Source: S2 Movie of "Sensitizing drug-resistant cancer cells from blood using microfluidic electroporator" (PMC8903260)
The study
The authors build a chip (PDMS channels bonded to a glass slide with patterned gold electrodes) designed to hold larger cells in suspension in small fluid vortices inside side chambers, so that they can be electroporated and exposed to drugs. They test it on human non-small cell lung cancer lines, HCC827 wild type and the gefitinib-resistant HCC827 GR6.

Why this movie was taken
It shows a run with HCC827 GR6 cells spiked into diluted healthy human blood, as a stand-in for circulating tumour cells. The view appears to be greyscale transmitted light with no fluorescent marker. It is a single view of part of the chip, which has 10 x 4 trapping chambers, each with electrodes. Text printed on some frames names the step, for example "Drug Solution Incubation". Drugs used in the study's blood experiments are gefitinib (100 nM), alone or with the c-MET inhibitor PHA-665752 (20 nM); which is used here is not stated. Pulse voltage, frame interval, playback speed and scale are not given for this movie.

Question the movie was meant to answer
What happens to the cells and other material in the chambers during the different steps of a run with spiked blood?

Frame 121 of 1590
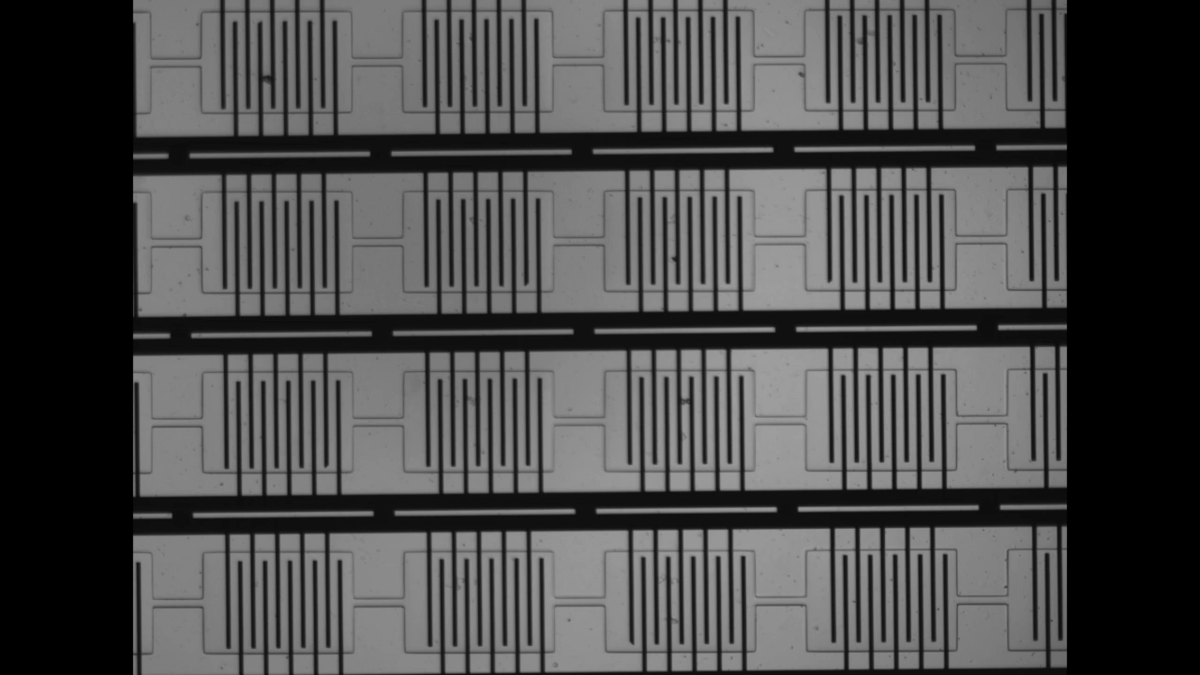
The system is a mixed suspension of HCC827 GR6 lung cancer cells in diluted human blood, to be sorted by size in flow. In comparable inertial vortex devices, cells stream along a narrow channel near its walls. Where the channel opens into a chamber, larger cells drift sideways into the recirculating vortices, while most red cells, being smaller, stay in the stream and wash out. Large leukocytes can be caught too. The interdigitated electrodes crossing each chamber can then pulse the captured cells, opening transient membrane pores that let poorly permeant molecules in.

HCC827 cells depend on mutant EGFR, which gefitinib inhibits. In other work, GR6 cells escape through MET amplification, which is why PHA-665752 is of interest. The run will show whether cells are captured, stay in place through pulsing and drug exposure, and remain intact.

At this moment the chambers hold no obvious orbiting cell population, and no dense red-cell haze darkens the channels, so the chip is probably primed with clear buffer before blood enters. A few dark clumps lie among the electrodes, notably in the upper-left chamber and one in the third row. They could be residue or early-captured aggregates; a single unlabelled frame cannot identify them or show whether fluid is moving.

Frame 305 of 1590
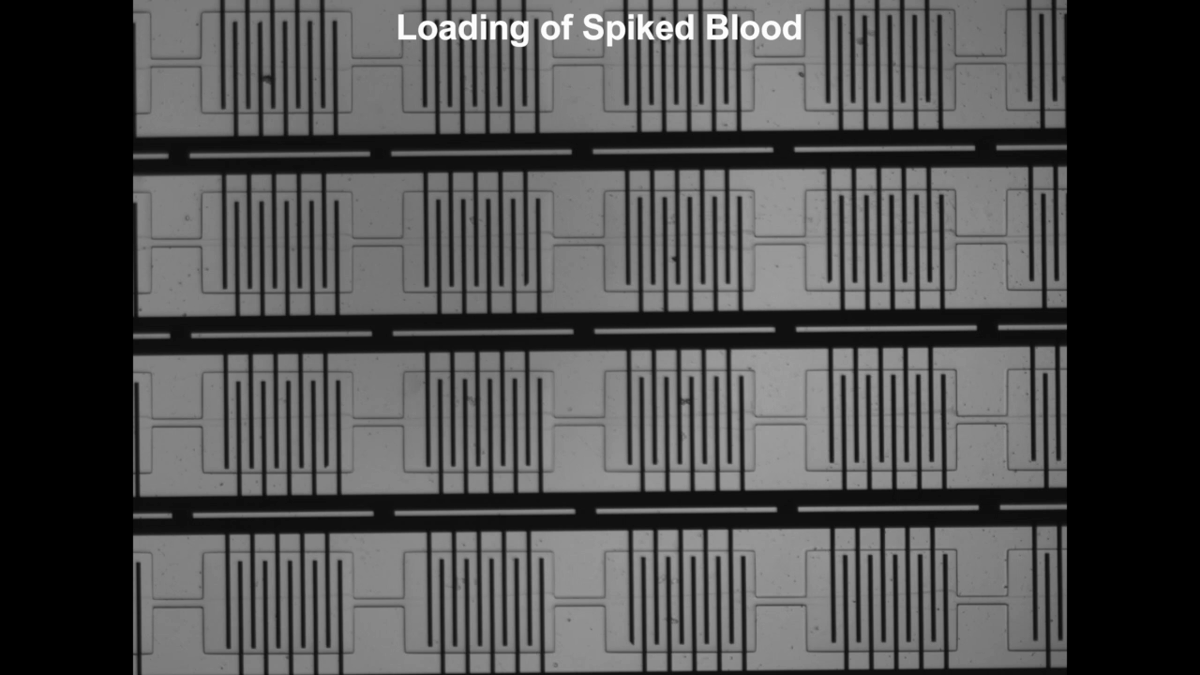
Diluted blood is now starting to cross the chambers, after a long stretch in which nothing changed. With the loading caption, faint streaks appear along the midline of several chambers, in line with the narrow channels and roughly along the edges of the through-stream. They are probably blood cells blurred by their speed, mostly red cells since these far outnumber everything else. The paired lines would fit cells focused near the channel walls, but a refractive boundary between blood and buffer could look similar.

The side regions stay mostly clear, so most material is passing straight through. Faint specks beside the stream in the fourth chamber of the second row could be the first cells entering a vortex, but one frame cannot show orbiting or tell a GR6 cell from a leukocyte.

The dark clumps were there before loading and have not moved, so they are most likely stuck residue, not vortex-trapped cells.

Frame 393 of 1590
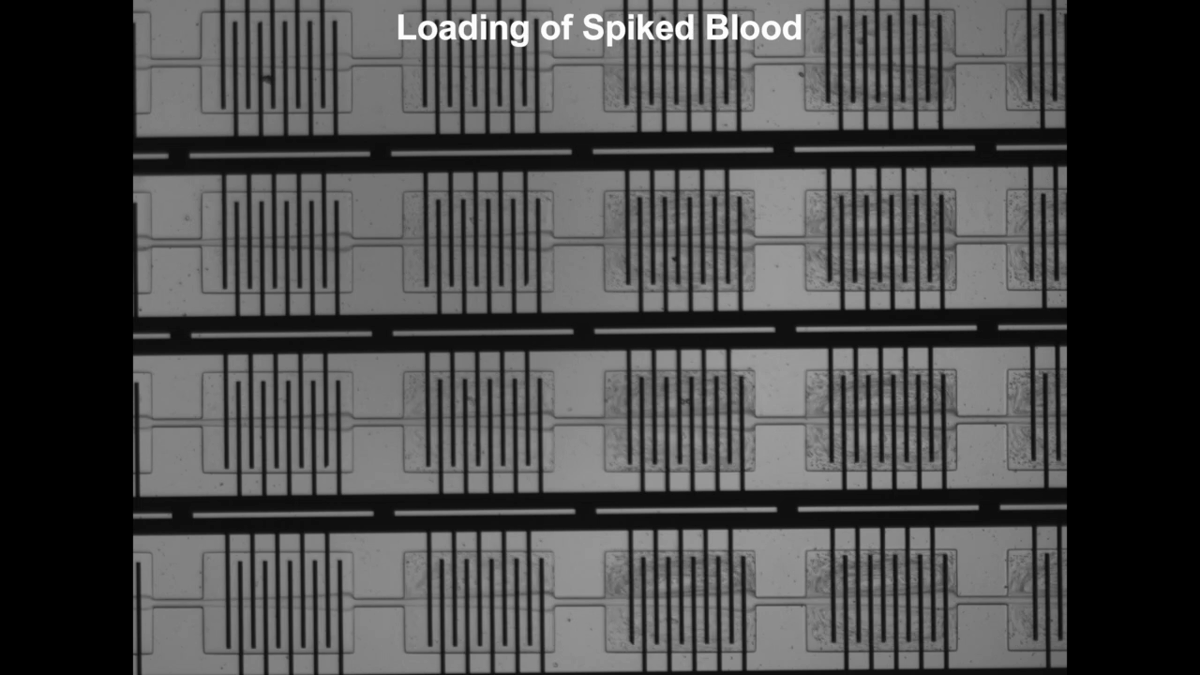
Blood cells are now being carried into the side regions and are recirculating there, so the chambers are filling with more than the rare cancer cells. Dense fine grains and curved streaks appear on both sides of the through-stream; the arcs fit cells blurred along vortex paths. At this density they are probably mostly red cells swept in with the fluid, not stably trapped, with any GR6 cells or leukocytes hidden among them.

The fourth column fills first, then the third, while the second is only lightly populated and the first stays nearly clear. If flow runs from first column to fourth, downstream chambers may fill more because cells have had longer to migrate sideways; with the opposite flow, upstream chambers would simply fill first. The stream's flare at one end of each chamber hints at the former but doesn't settle it. The stuck clumps stay put, even amid moving cells.

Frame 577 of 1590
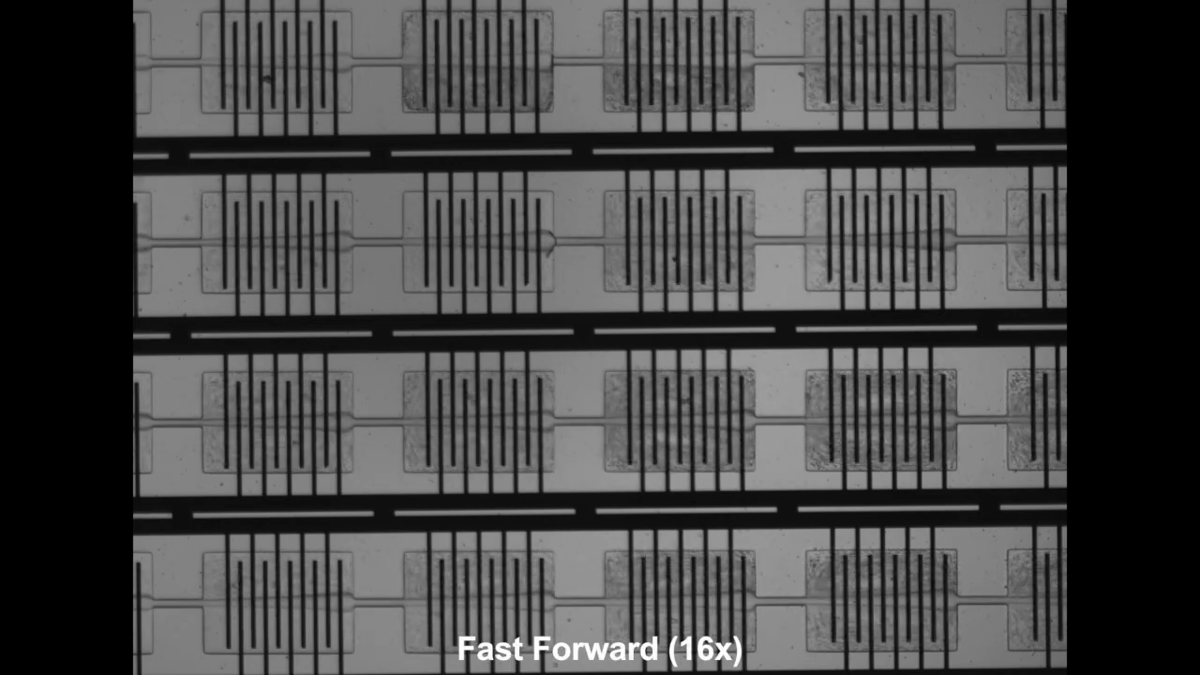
Most chambers have now reached a plateau, where blood cells entering and leaving the vortices roughly balance, but objects lodging at two chamber outlets abruptly reset two rows. The footage is now sped up 16-fold, so this spans much more real time. In the lower two rows, granular material has spread into the first and second columns.

In the top row, a small dark object wedges at the second chamber's outlet near frame 465 and stays. At that moment the second chamber, sparse until then, fills on its visible side, and the third becomes the densest of the row. Near frame 508 a curved strand lodges at the same outlet of the second row, with the opposite result: the second, third and fourth chambers lose most of their shading at once, while the other rows hold theirs. The third largely refills; the fourth stays sparse.

The two coincidences, each within a few frames, suggest that lodged material reshapes the jet feeding the vortices, perhaps skewing it toward one side in the top row and weakening it in the second. The sudden emptying also fits recirculating cells, probably red cells, that are not stably trapped. The strand could be a fibre, a clot or a cell aggregate. GR6 cells still can't be picked out, and the caption doesn't say whether washing has begun.

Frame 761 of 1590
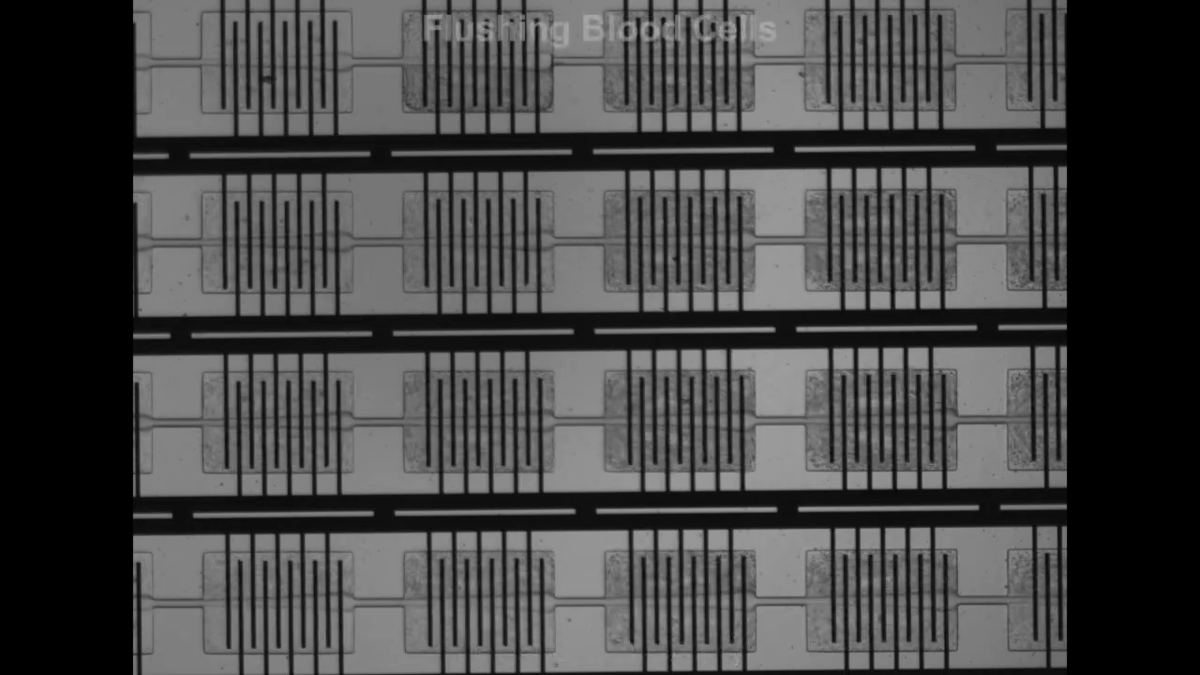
The second row's vortices recover once the lodged strand breaks free, and its fourth chamber, sparse before, refills with recirculating cells. The strand leaves the second chamber's outlet near frame 625. A similar dark object then sits at the third chamber's outlet until about 646, and then that is gone too. If it is the same object, flow runs from first column to fourth, as suspected. The third chamber becomes denser as soon as the strand leaves its upstream outlet. The fourth is only partly refilled while the object sits at the third outlet, and is dense within a few frames of its leaving. This stepwise return strengthens the idea that a partial blockage had weakened or skewed the flow feeding the vortices downstream, so the emptying was probably a local fault rather than ordinary turnover.

Elsewhere loads change little, suggesting that cell entry and loss are roughly balanced. The object wedged at the top row's second outlet has not moved, and the chambers on either side of it keep their raised load. The flushing caption is only now appearing, and the chambers are still full. Whether larger cells, including GR6 cells, remain as the probable red cells wash out is still untested.

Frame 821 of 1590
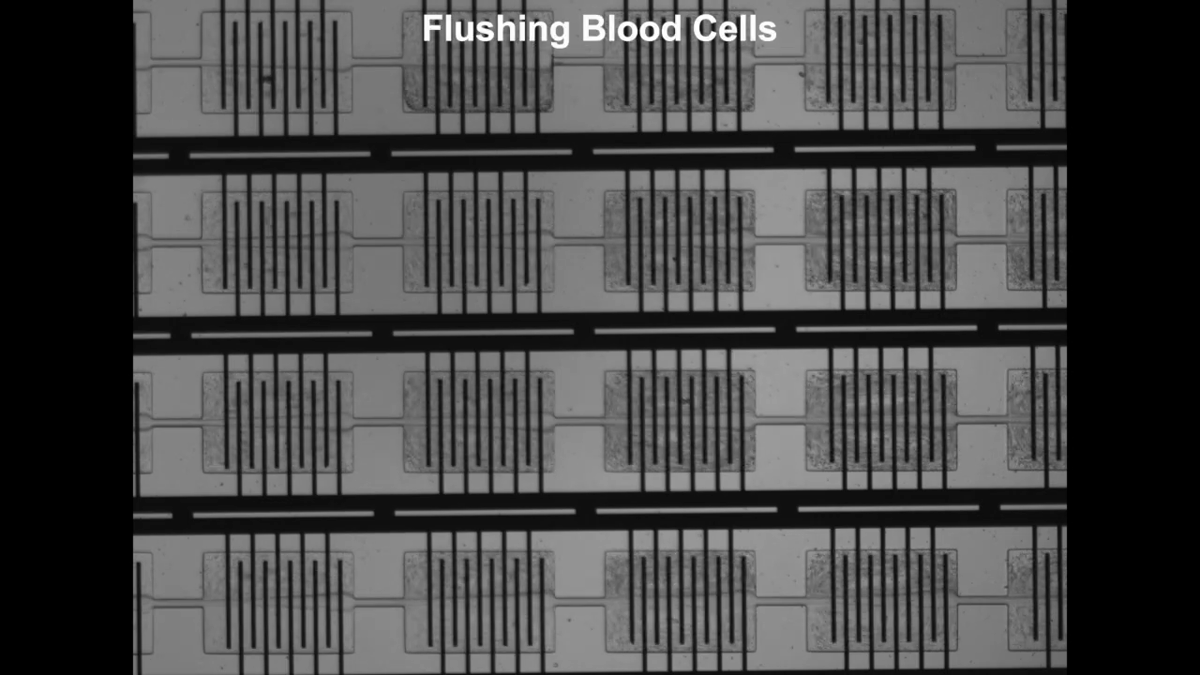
The vortices are still holding most of their load although the flushing step has been announced, so no clear washout of blood cells is visible yet. The third and fourth chambers of the middle rows stay densely granular, and their curved streaks keep changing, which fits cells still circulating. The stuck clump in the third row's third chamber has not moved.

A delay is plausible. Cell-free buffer would replace blood in the through-stream first, while cells in the recirculating flow leave only when collisions or drift carry them across its boundary. However, the frames don't show whether buffer has reached these chambers. The 16-fold label is no longer shown, so little real time may have passed.

Persistence so far therefore doesn't show stable trapping, even though dense crowding could be hiding GR6 cells. The test is whether a sparse population of large cells remains once the probable red cells thin out.

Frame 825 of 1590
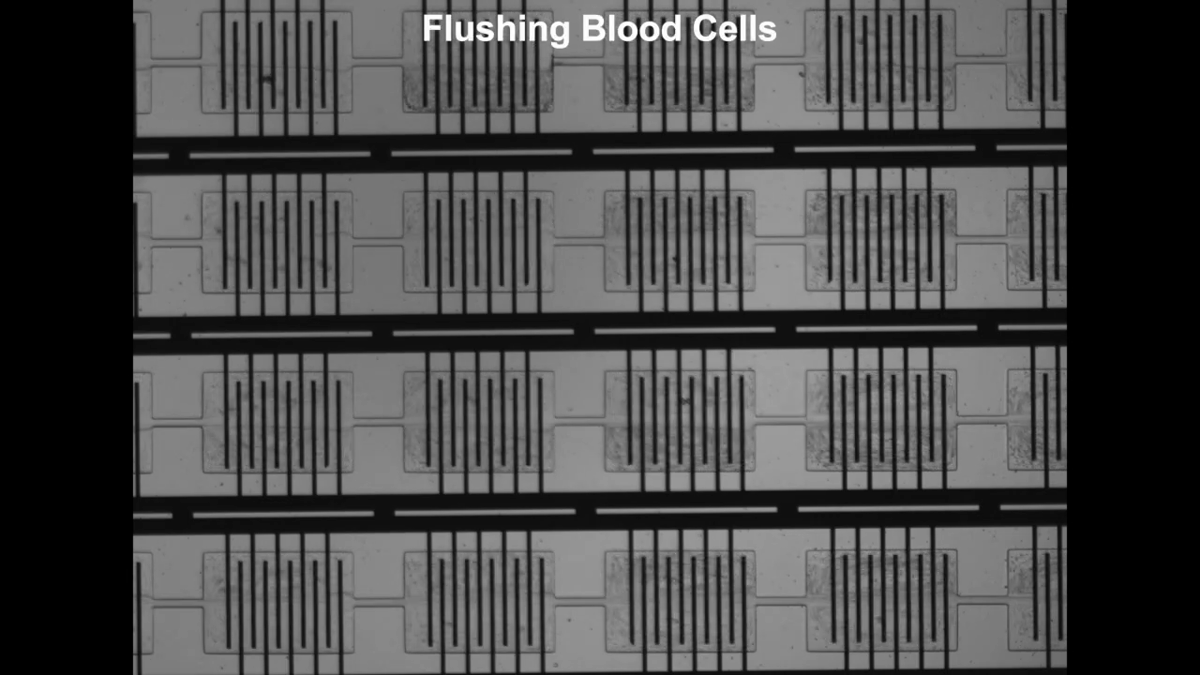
Buffer is now replacing blood in the through-stream, and the vortices are beginning to lose cells. In the middle rows the midline streaks go first in the first and second chambers and then in the third and fourth, as expected for a clear front travelling from first column to fourth. The flare at the chamber outlets fades with them, so it was probably made by the cell-laden stream or a blood-buffer boundary. The stream clears first, and the side regions only thin. This fits the delay suggested earlier: recirculating cells, probably mostly red cells, must cross back into the stream before they can leave.

The third and fourth chambers of the middle rows have each lost roughly two fifths of their shading, so the fourth looks more granular mainly because it started with more cells, not because it drains later. The bottom row is a little behind, and the top row lags most, with its dense side regions hardly thinned. The object wedged at the top row's second outlet may be throttling its flow. The stuck clumps remain. No distinct population of large cells has emerged, so selective retention of GR6 cells is still unshown.

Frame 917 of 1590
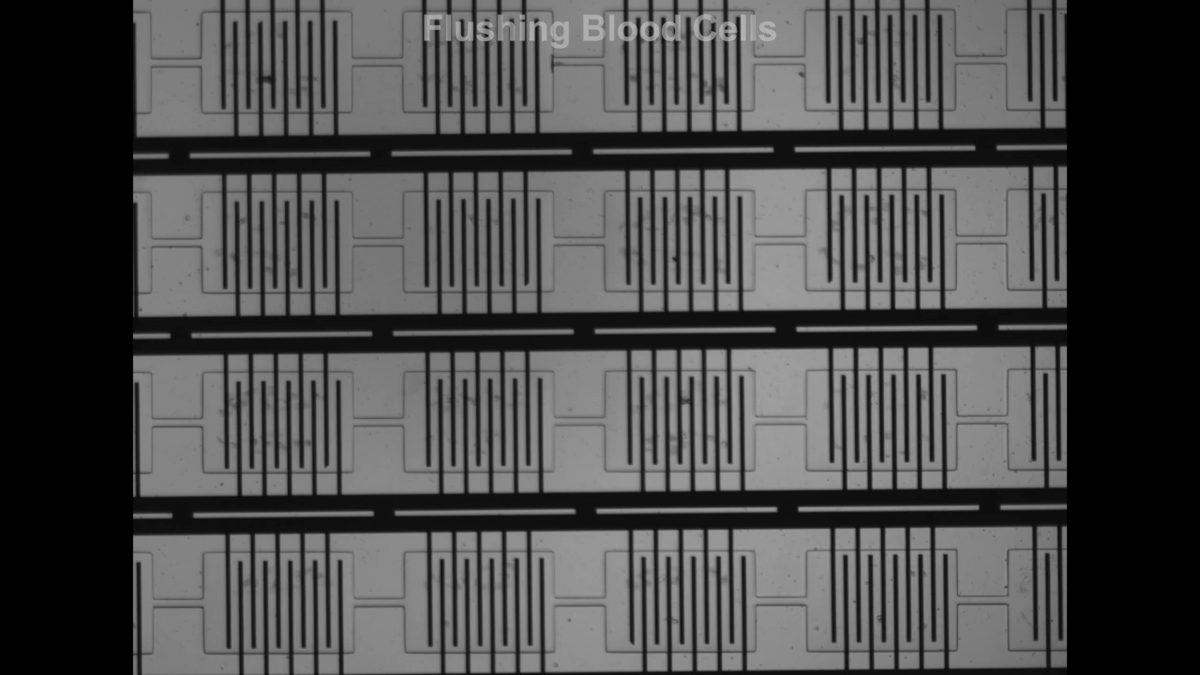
The chambers have now lost nearly all their fine granular load, leaving a sparse population of larger bodies in the vortices. The clearance is abrupt: soon after the stream clears, the side regions follow, including the lagging top row. Probably red cells crossed back into the cell-free stream and were not replaced.

The survivors appear as soft, curved smudges on both sides of the stream. They shift from moment to moment while their numbers stay roughly steady, which fits cells orbiting in stable trapping paths, where inertial lift favours larger particles. This is the first good evidence here of selective retention. The survivors could be GR6 cells, large leukocytes or small clusters; without a marker they can't be told apart.

Retention doesn't follow the earlier crowding: the third row's first chamber now holds more than its once-dense fourth, while the second row's second chamber is almost empty. Red-cell load was therefore a poor guide to capture. The stuck clumps remain fixed amid the moving cells.

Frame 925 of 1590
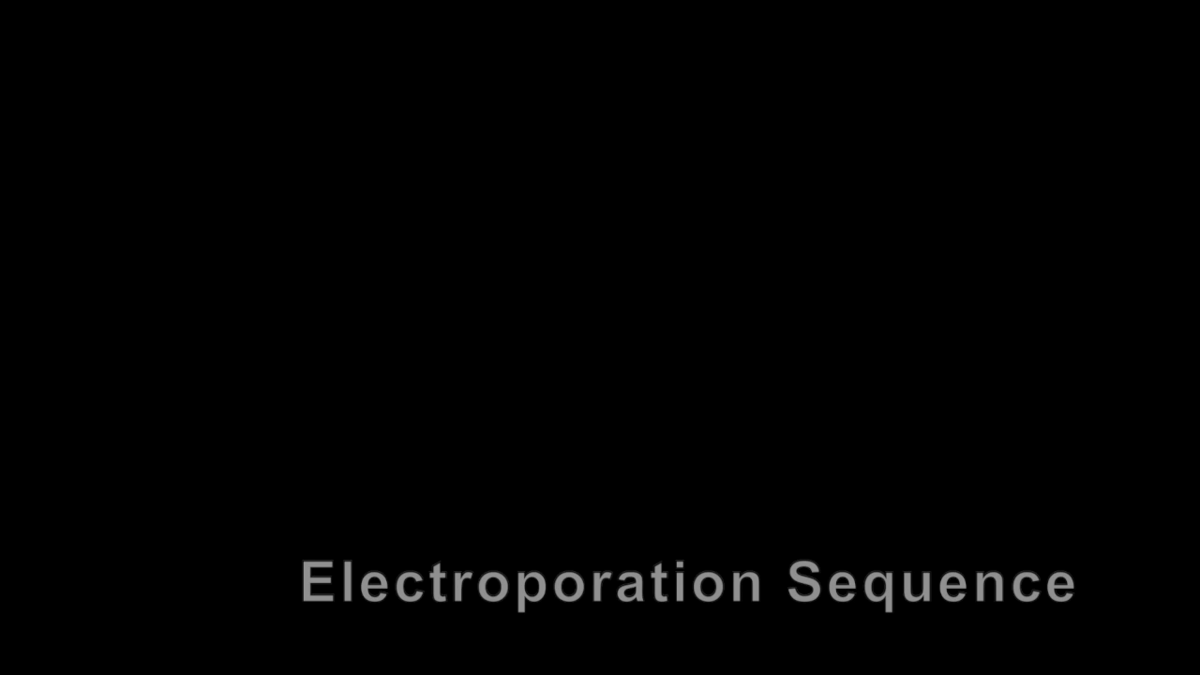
The retained cells are still circulating when last seen, and the run then cuts to a title card announcing electroporation, so no response to a pulse has been shown yet. In that last view the large bodies have changed position within their vortices, while each chamber keeps roughly its own load: the third row's first chamber is still well populated and the second row's second chamber nearly empty. This supports stable orbiting after the red cells have gone, but only over a brief moment.

Size matters for the next step too, since in a given field a larger cell generally develops a larger transmembrane voltage. Any GR6 cells or large leukocytes should therefore porate more readily than leftover red cells. Unlabelled imaging can't show pores directly. What it could reveal is cell loss, lysis, clumping, or gas bubbles from electrolysis at the electrodes. The cut hides an unknown amount of real time.

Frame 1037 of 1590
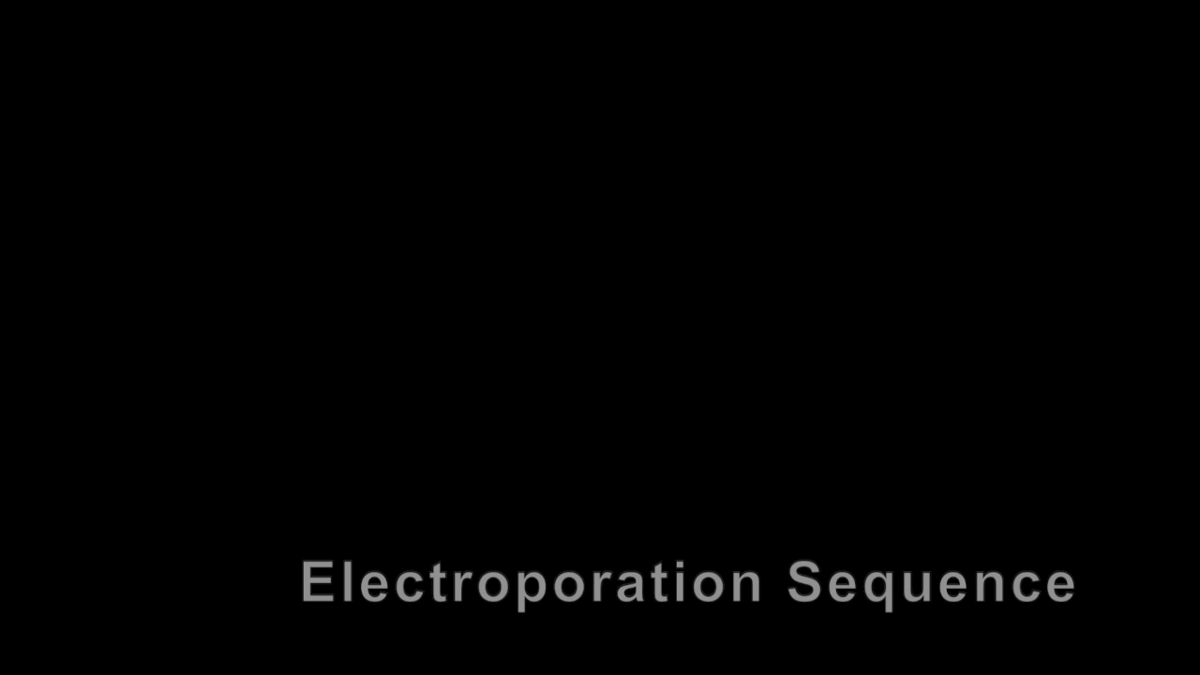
The cells are out of view throughout this interval: only the electroporation title is shown, so nothing can be said about how they respond to a pulse. The title is fading again, which suggests chamber footage is about to return, but it doesn't show whether any pulse has been applied or how much real time has passed.

The trapped cells' last known state is still the baseline: sparse large bodies orbiting, with the third row's first chamber well populated and the second row's second chamber nearly empty. Because vortex trapping depends on continued flow, a similar distribution on return would suggest that the flow, and with it the trapping, was maintained. Losses would be harder to read, since a flow interruption could release intact cells just as pulsing could lyse them. In other work, pores open within microseconds and often reseal over seconds to minutes, so intact-looking cells could still have been permeabilised.

